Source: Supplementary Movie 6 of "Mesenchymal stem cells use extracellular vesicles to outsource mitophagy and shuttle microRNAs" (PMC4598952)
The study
The authors grow human bone marrow mesenchymal stem cells, collect the extracellular vesicles they shed into the medium, and test how these vesicles and macrophages interact in culture and in mouse lung.

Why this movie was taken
Stem cells were stained with Cy5 dye and their vesicles isolated and added to living macrophages, here without the phagocytosis inhibitor dextran sulfate that is used in a companion movie. The exact macrophage source is not given for this movie; the methods list bone marrow macrophages from several mouse strains and the mouse line RAW 264.7. Red is presumably the Cy5 vesicle label. The green, cell-sized signal is not explained, but presumably marks the macrophages. Single panel: a confocal volume shown in a 3D box whose viewing angle can change. The caption gives a period of 18 min; the small clock at lower left seems to run only from 0 to 20 s and may be uncalibrated. No readable scale bar.

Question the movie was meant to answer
Where is the vesicle label relative to the macrophages, and does this change over time?

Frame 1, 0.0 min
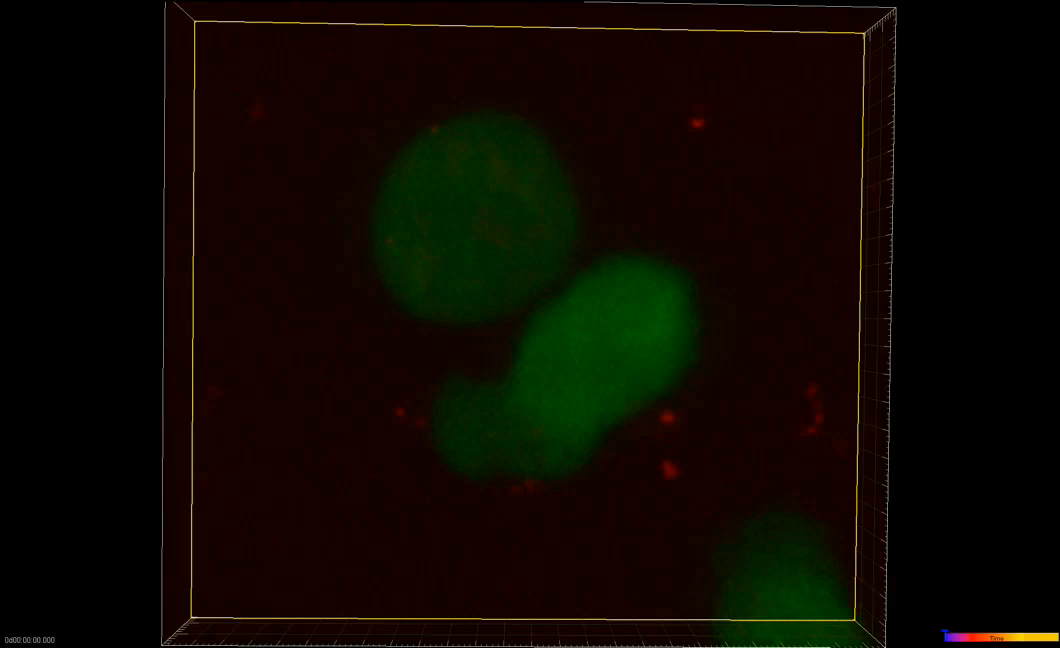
Macrophages are professional phagocytes: their surface receptors bind particles, actin drives the membrane around them, and the cargo is carried inward to be digested or reused. Here they meet vesicles shed by mesenchymal stem cells, which can carry membrane, proteins, RNA and, in related work, even mitochondria. With no dextran sulfate to compete for scavenger receptors, that uptake route should be open, so the test is whether the Cy5 vesicle label stays outside, gathers at the surface or enters the cells.

At the start, most of the distinct label is still outside the presumed macrophages. Several Cy5 spots lie in the space around the cells, some alone and some in a short chain, and a few sit against or close to the cell margins. Single small vesicles are below the resolution of light microscopy, so the larger spots are probably clusters or large vesicles. The rounder cell also carries faint, patchy Cy5 signal within its outline. This could be early uptake, but vesicles above or below the cell would look the same in this projection. The neighbouring brighter body overlaps a dimmer lobe, either a second cell or part of the same one. The smooth outlines show no engulfing protrusions, though thin ruffles could be too dim to see.

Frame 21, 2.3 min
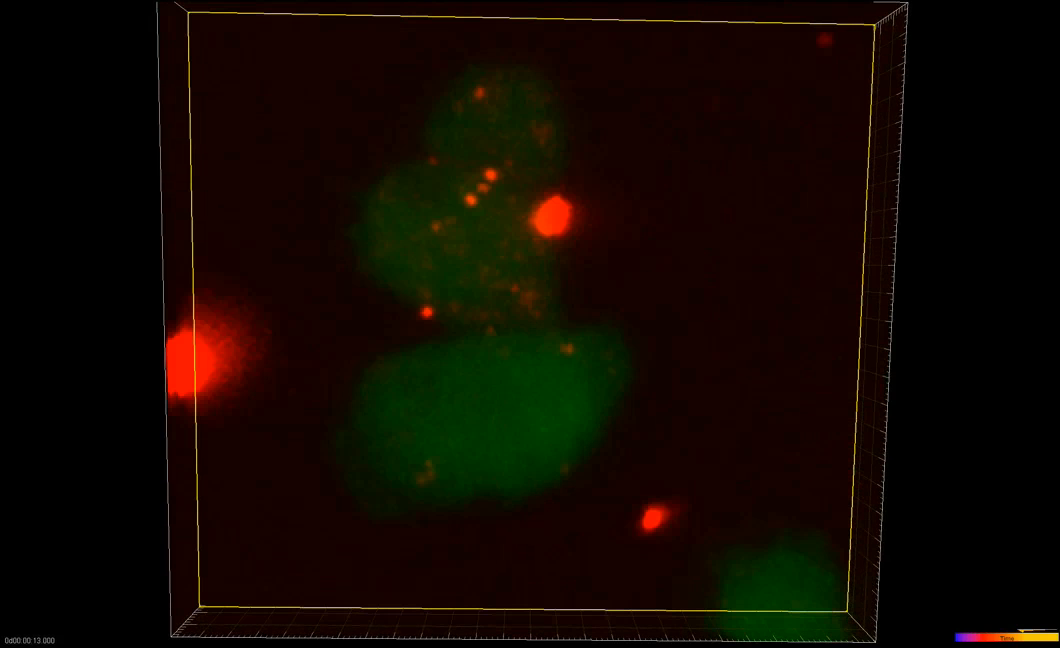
The upper macrophages are accumulating vesicle label, consistent with surface capture followed by endocytosis or phagocytosis. A bright Cy5 spot meets the margin of the rounded cell; similar spots then lie over its outline, and detectable puncta over the upper cells rise from about 4 to nearly 50. Many probably sit in endosomes or phagosomes, although surface-bound clusters could look similar in this projection. The lower cell, whose dim lobe merges back into one body, goes from none or one to fewer than ten.

The rounded cell elongates slightly and is then replaced by two lobes with a waist. Each covers about 0.6 of the original outline, close to what two equal daughters sharing one volume would give, so division is plausible; a hidden second cell remains possible without a chromosome marker. Such reshaping fits minutes better than the displayed 13 s.

Much larger Cy5 bodies, probably aggregates or debris, also pass through. The largest overlaps the lower cell's margin at about 1.2 min and is gone at the next time point, so that cell was not simply short of material nearby, unless the body lay at another depth. Another touches the upper cells at the end; contact is visible, but engulfment is not.

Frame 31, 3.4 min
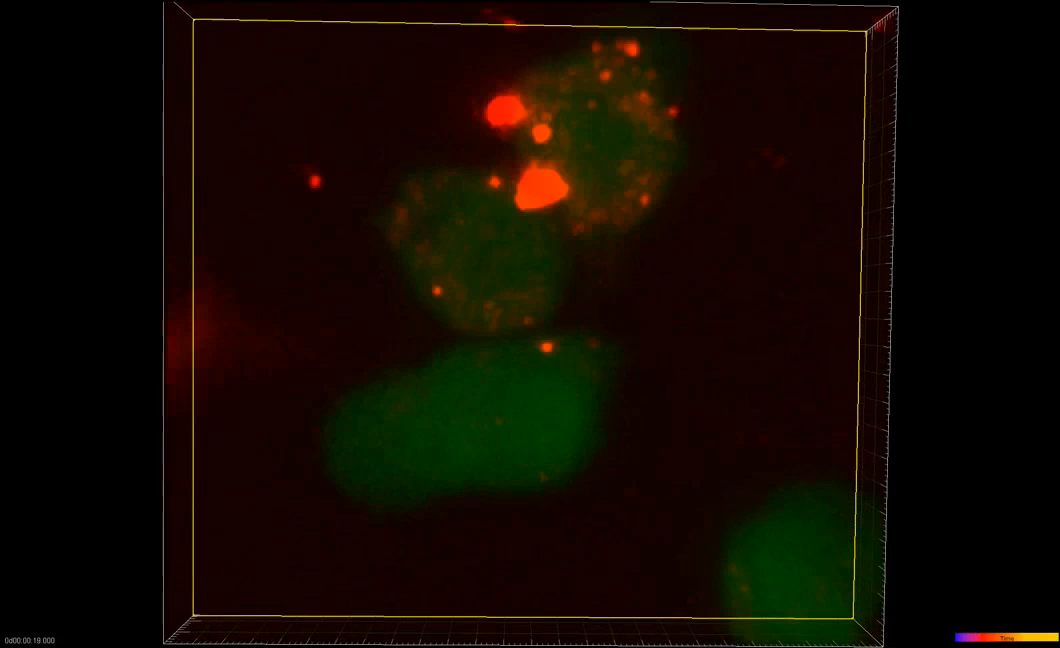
The upper macrophages are holding on to vesicle label and accumulating more of it. A large Cy5 body stays at the contact between the two upper cells while free clusters come and go around them, so it is probably tethered by surface receptors or partly engulfed. It changes from compact to lobed and back to compact, perhaps as smaller clusters join it or membrane pulls on it. A second large body reaches the topmost cell's margin only at the end.

The topmost cell gains many puncta, mostly around a central zone with little label. If that zone is the nucleus, the pattern fits cargo in cytoplasmic endosomes or phagosomes and strengthens the case for uptake, though some puncta may still be on the surface.

The two upper lobes now stay distinct though still touching, which favours two cells; whether they arose by division is unresolved. The lower cell lengthens but remains sparsely labelled, so the difference in uptake or exposure persists.

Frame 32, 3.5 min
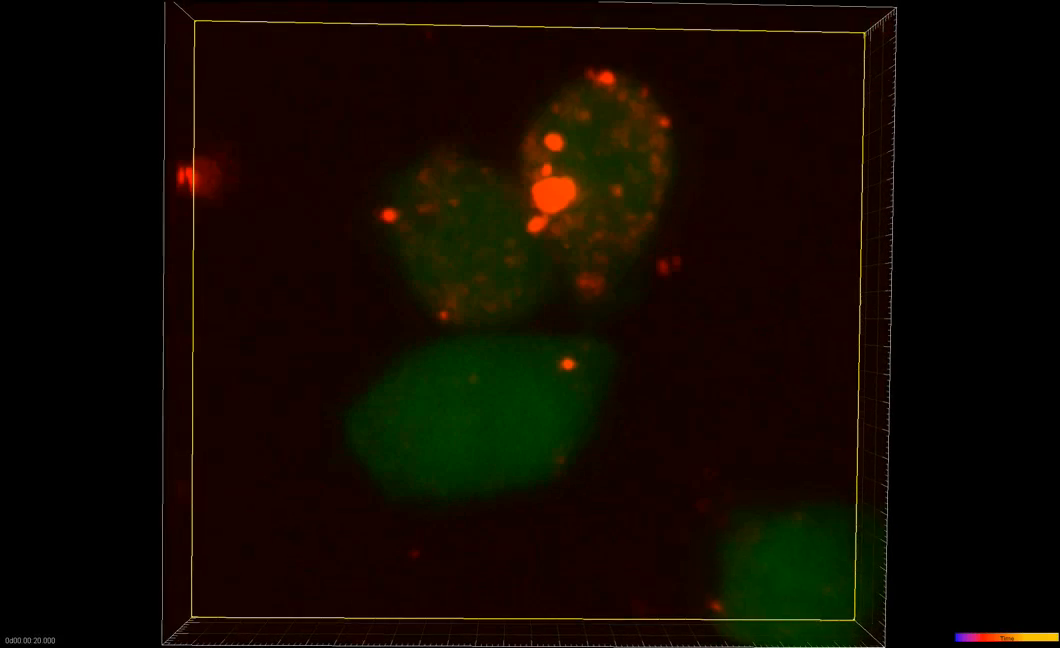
Vesicle label is now concentrated on or in the two upper macrophages, consistent with capture and uptake. Their puncta number roughly 80 to 100 over the last few time points, against about 7 on the lower cell, so accumulation has levelled off rather than visibly continuing. The large Cy5 body that sat between them now lies within the topmost cell's outline, with smaller bodies beside it. That cell has probably drawn it in or moved around it, but in this projection it could still be on the surface. The second large body is no longer at the margin, and the retained one has not grown, so the second probably detached rather than fused: contact alone did not ensure capture.

Dim puncta are spread more widely through the neighbouring upper cell, as expected if endosomes are moving, while the topmost cell's puncta still surround low-label zones. The lower cell has shortened and rounded but stays sparsely labelled, with one bright spot now farther inside its outline. The heavily labelled cells have the weaker green signal, but the rounded cell was already this dim before it collected label. The dimness is therefore a prior difference between cells, not a sign that labelling damaged their membranes; different cell states could still affect capture.

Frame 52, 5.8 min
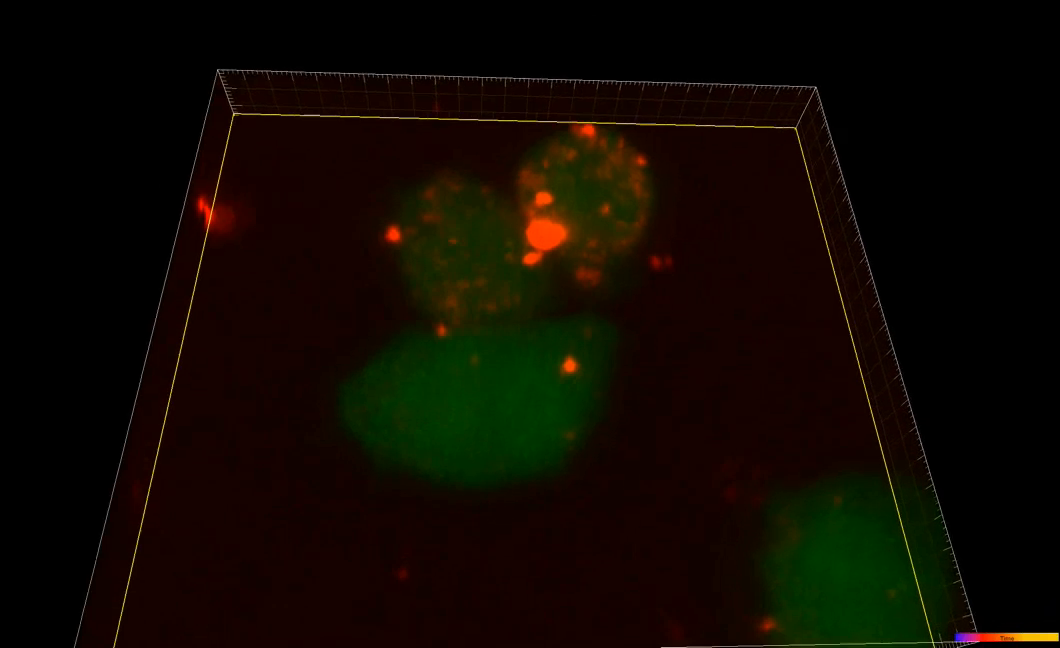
The macrophages and their cargo show no further change here: the clock stays at 20 s while the view tilts, so this is a second look at the final time point. The topmost cell's rounder outline and the apparent joining of two small Cy5 bodies beside the large one come from viewing angle, not cell rounding or vesicle fusion.

The tilt does test where the label sits. Most puncta in the two upper cells still project within their outlines, which fits cargo in endosomes or phagosomes, though particles on the membrane would also stay with the cell. The large body remains against the topmost cell, but shifts toward the dim bodies at that cell's lower margin, so they lie at different depths; it may be only partly enclosed. The lower cell's bright spot also shifts relative to its margin, weakening the earlier suggestion that it moved inward. The labelling difference between neighbours persists in this view.

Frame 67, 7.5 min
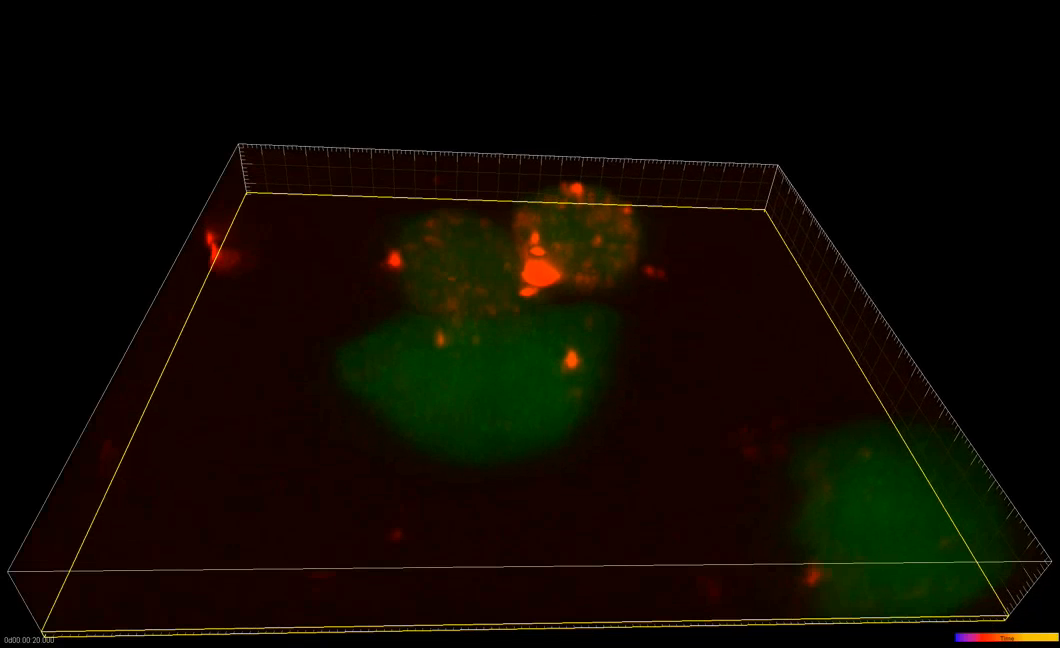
The macrophages and their cargo still show no change in time: the clock holds at 20 s while the volume tilts to a more oblique view, so this interval tells us about position only.

The two upper cells keep their scattered puncta within their outlines, as expected for cargo in endosomes or phagosomes. In the topmost cell, the low-label zone is less distinct from this angle, which suggests that puncta also lie above or below it. That fits cytoplasm around a nucleus, but membrane-bound particles on a rounded cell would form a similar shell.

The small Cy5 body beside the large one separates into two at different depths, so these are probably neighbouring aggregates. The large body stays at the topmost cell's margin, beside its neighbour, which favours tethering or partial engulfment over complete internalisation. A spot at the junction between the upper neighbour and the lower cell now overlaps the lower cell, so it cannot be assigned to either one.

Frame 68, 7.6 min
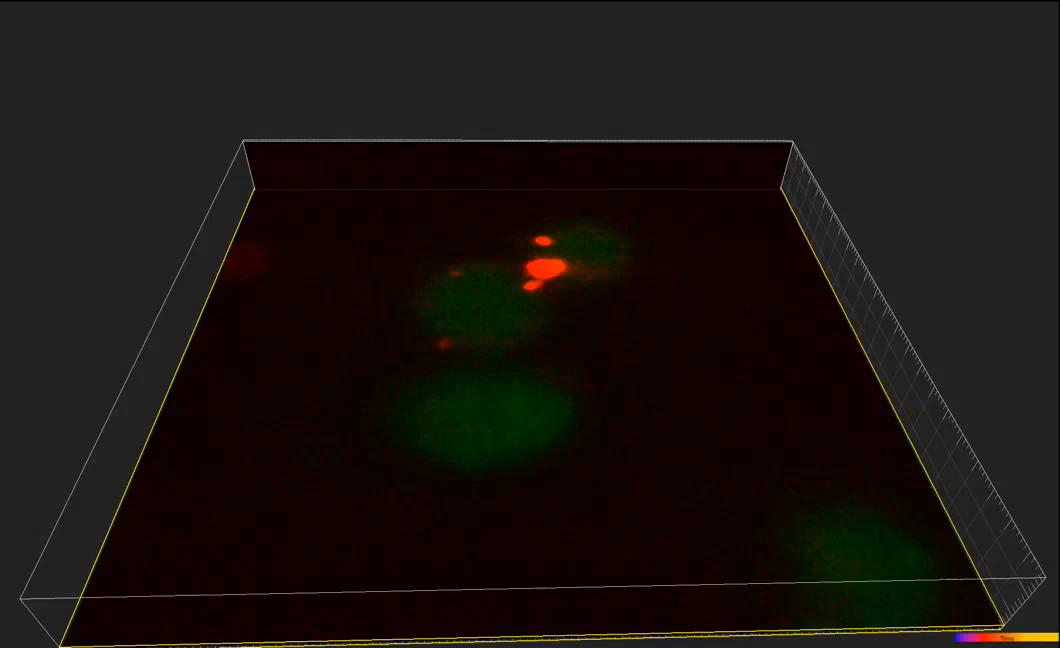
The macrophages have probably not changed. The label seems to vanish because the display now appears to show a thin section of the volume: scattered puncta, distant clusters and the outer parts of every cell disappear together, while the large Cy5 body and its satellites keep their arrangement. The clock is no longer visible, so a change of time point cannot be fully excluded.

This is a better test of where the label sits. At this depth both upper cells are nearly free of puncta inside. The upper neighbour has two spots at its edge, and the topmost cell has only a faint rim of label. Most puncta must therefore lie at other depths, in a shell that fits either thin cytoplasm around a nucleus or vesicles bound to the surface.

The large body bridges the gap between the two cells, mostly outside the topmost cell's signal, so my earlier suggestion that this cell had drawn it in now looks weak; tethering or partial engulfment fits better. The lower cell's bright spot is absent, so it lies above or below this plane.

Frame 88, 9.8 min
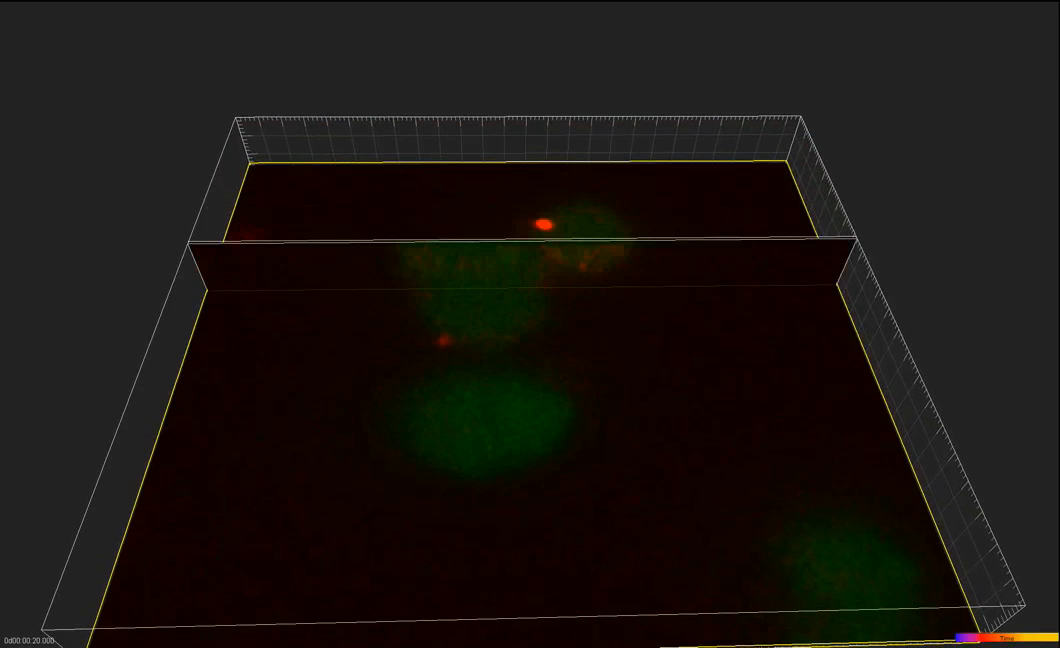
The macrophages and their cargo have not changed: the clock is back at 20 s, so my doubt about a different time point can be dropped. A second, vertical section now sweeps from behind the topmost cell toward the lower one, showing depth.

This side view strengthens the case for uptake. The topmost cell has Cy5 patches spread through its far part, then, nearer its middle, patches mostly flanking a low-label core. Many lie within the cell's own signal and away from the earlier horizontal plane. That fits endosomes or phagosomes in cytoplasm around a presumed nucleus. Depth blur stretches the patches, however, so some could still be on the membrane.

The large body is cut where the two upper cells meet, with fainter label extending above it, which still favours tethering or partial engulfment. It then disappears only because the section hides it. The upper neighbour now also shows patches within its profile at another depth. The section has not reached the lower cell, so its spot remains untested.

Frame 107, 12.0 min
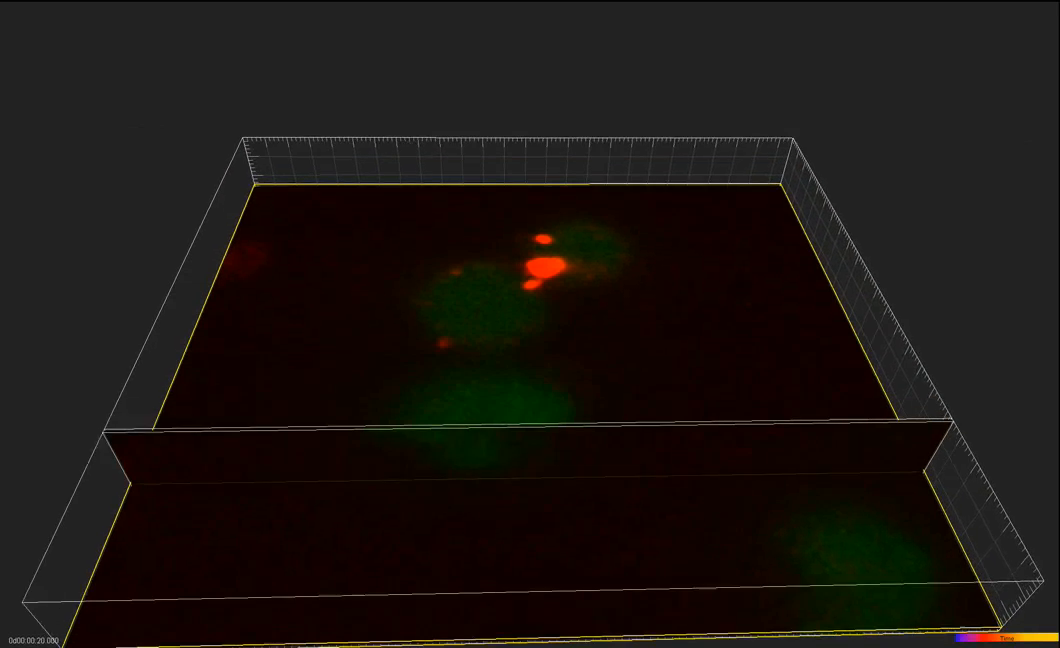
The macrophages and their cargo are still held at the final time point, with the clock at 20 s, but the vertical section now passes through the lower cell and tests the difference between neighbours in depth. In the upper neighbour, the section shows several dim Cy5 patches within the cell's own signal, off the nearly label-free horizontal plane. That fits endosomes or phagosomes gathered at one level, perhaps beside a nucleus, although label on the membrane could also be blurred into the profile.

The lower cell gives a broad, even profile with almost no Cy5 inside. One bright, compact spot does appear, at 10.8 min, on the sloping edge of the profile near the side facing its neighbours; its position fits the bright spot seen earlier. It therefore lies at the cell's periphery, attached to the surface or just beneath it, rather than deep inside. A few very faint spots appear elsewhere near the edges. The sparse labelling is not just a projection effect: this cell has probably captured fewer vesicles, through lower exposure or activity. Its profile is cut off abruptly at the volume's edge, so unseen label may lie beyond.

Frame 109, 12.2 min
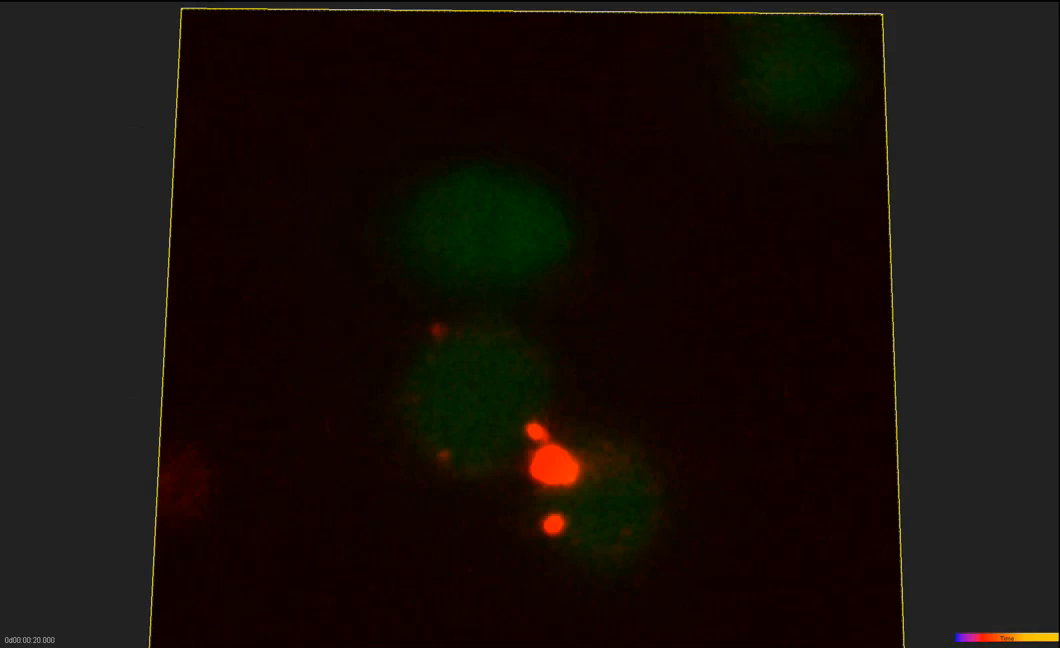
The macrophages and their cargo have not changed: the clock stays at 20 s, and the volume has turned over, so the same horizontal section is now seen nearly face-on from its other side, with the cells in mirrored order.

This view clarifies who holds label at this depth. The large Cy5 body sits between the two labelled cells, touching the edge of the formerly topmost one, and one satellite joins it by a narrow neck. Neither cell's signal surrounds it, so tethering or partial engulfment still fits best. That cell's faint puncta lie mainly around a low-label centre, as expected for endosomes around a nucleus or vesicles on its membrane.

A spot facing the lower cell sits on its neighbour's margin, across a gap. If this is the junction spot I could not assign earlier, it probably belongs to that neighbour. The lower cell and a fourth, edge-clipped cell are smooth and nearly label-free here, so capture differs among cells, through exposure or state.

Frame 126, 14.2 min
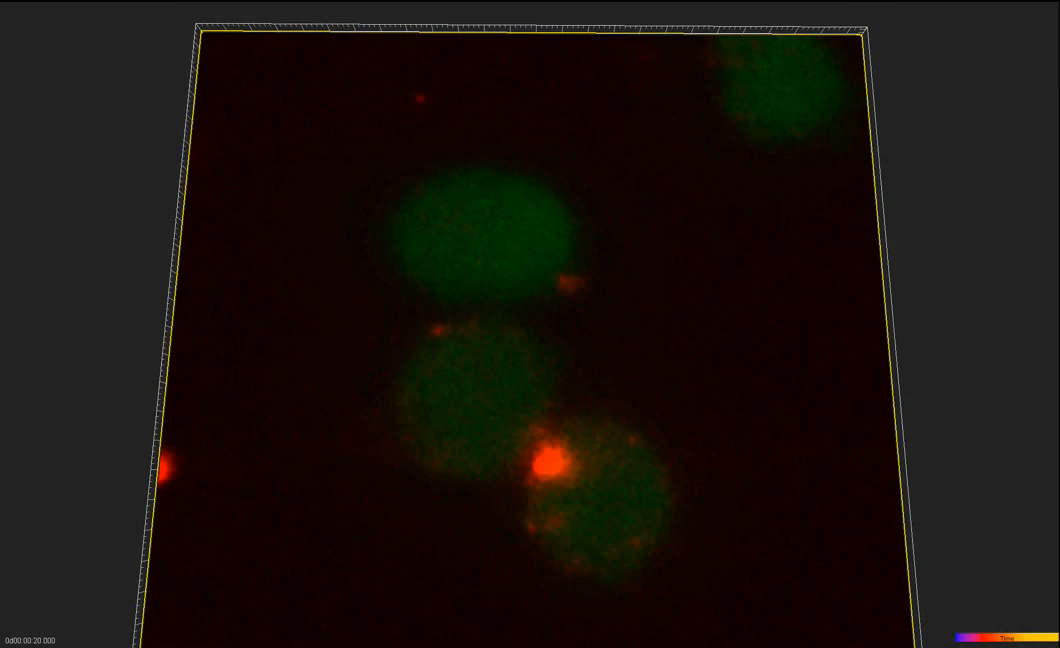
The macrophages and their cargo have not changed: the clock stays at 20 s, and the horizontal section is moving in steps to new depths. The apparent shrinking of the large Cy5 body and loss of its satellites are therefore not digestion or detachment. The satellites are mainly at the earlier depth, while the large body extends through several levels.

The formerly topmost cell is wider at this level, and the large body now overlaps its margin instead of sitting mostly outside. That favours this cell over its neighbour as the main holder and fits a body seated against a curved surface or partly engulfed, though blur from other depths may exaggerate the overlap. Its small puncta lie mostly near the rim around a label-poor centre, as expected for cortical endosomes around a large nucleus or for bound vesicles.

The lower cell remains nearly label-free inside, but a spot appears at its outer edge. If this is its earlier bright spot, it is probably surface-attached, which further weakens my suggestion of inward movement.

